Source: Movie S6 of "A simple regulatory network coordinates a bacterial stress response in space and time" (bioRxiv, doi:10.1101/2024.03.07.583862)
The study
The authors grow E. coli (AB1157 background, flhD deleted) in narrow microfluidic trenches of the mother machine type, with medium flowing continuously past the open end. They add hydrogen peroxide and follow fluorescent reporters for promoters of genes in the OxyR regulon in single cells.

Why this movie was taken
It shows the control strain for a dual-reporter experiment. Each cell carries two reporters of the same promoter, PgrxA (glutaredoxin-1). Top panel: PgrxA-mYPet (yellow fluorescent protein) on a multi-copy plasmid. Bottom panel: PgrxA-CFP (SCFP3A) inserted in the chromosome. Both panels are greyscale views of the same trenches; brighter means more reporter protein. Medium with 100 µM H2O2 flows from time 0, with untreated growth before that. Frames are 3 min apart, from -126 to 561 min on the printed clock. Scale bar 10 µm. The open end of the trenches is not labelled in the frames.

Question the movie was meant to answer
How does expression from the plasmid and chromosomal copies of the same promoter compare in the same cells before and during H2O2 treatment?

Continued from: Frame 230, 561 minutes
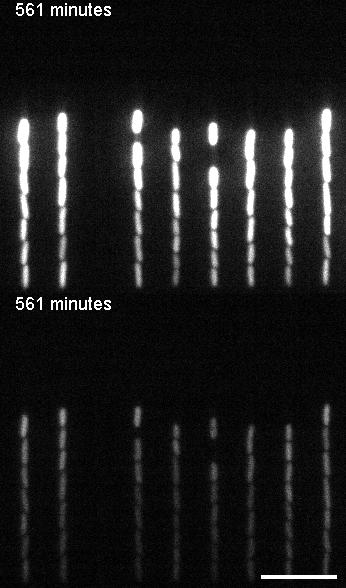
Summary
These *E. coli* cells use OxyR, known to be oxidised directly by H2O2, to activate PgrxA. Before treatment (-126 to 0 min) they doubled about every 45 min while outer cells left at the open end. Plasmid mYPet was visible and chromosomal CFP barely detectable. Peroxide induced both copies: mYPet about doubled in most files by 6 min, and CFP rose from 9 min. Growth slowed without stopping, most in the first 15 min (doubling roughly 60–70 min), probably because of oxidative damage, and was back near 47–50 min by 54–102 min. CFP peaked at about eight times its untreated level around 30–48 min, then eased, and mYPet fell below the display ceiling in inner cells, as expected if AhpCF and KatG lowered internal H2O2 and dilution outpaced synthesis. From 102 to 561 min most cells grew steadily in peroxide, with highest output near the open end. Closed-end cells were lower, with occasional pulses in both reporters: in the seventh file around 252–276 min, when growth there nearly stalled, and in the fourth file from about 360 min.

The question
The movie answers this partly. Both copies respond to peroxide, stay well above their untreated levels and are weaker toward closed ends. Before treatment they hardly agree: plasmid mYPet varies, and one cell's mYPet rose 2.5-fold from -60 to -36 min with flat CFP. During treatment, among inner cells whose mYPet is not saturated, the two reporters correlate moderately (rank correlation about 0.4–0.6). Where mYPet steps clearly between neighbouring cells, CFP usually changes in the same direction (about 84% of steps), though less strongly, and about a fifth have no clear counterpart. In this range CFP varies between cells about as much as mYPet, so chromosomal expression is not clearly more uniform; both report a shared OxyR signal, with plasmid-specific variation probably added. CFP's later detection need not mean later transcription, given differing brightness and maturation. Faint untreated CFP and saturated mYPet in most outer cells limit the comparison.

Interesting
1. Closed-end cells generally express less PgrxA from both copies (189, 561 min). Outer cells may scavenge H2O2 for them, as shown in other mother-machine work (PMC10935545). I am confident of the trend and moderately confident of the cause here, because brightening after shedding was inconsistent. The clearest case is the seventh file: after it lost over 9 µm of cells at 249–252 min, inner growth nearly stalled and CFP almost doubled, though growth there had already slowed before the loss. Test with an H2O2 sensor, sparsely filled trenches and scavenger-deficient neighbours.

2. mYPet can surge or lag in single cells without matching CFP, as in the founder and its neighbour (-60 to 0 min) and the second cell of the fourth file from the right (15–30 min). This could mean fluctuating plasmid number; inheritance of stable mYPet then carries it into daughters. I am moderately confident, since weak CFP could hide differences. Test by counting plasmids in single cells, swapping the fluorophores and adding a constitutive plasmid reporter.

3. Growth dips after peroxide arrives, then recovers while peroxide continues, matching earlier work (PMC9827559). Cells may pay a brief cost until scavenging is built up. I am confident of the dip and less sure of its cause. Test by tracking elongation alongside internal H2O2 in wild-type, ΔoxyR and ΔahpCF ΔkatG cells.

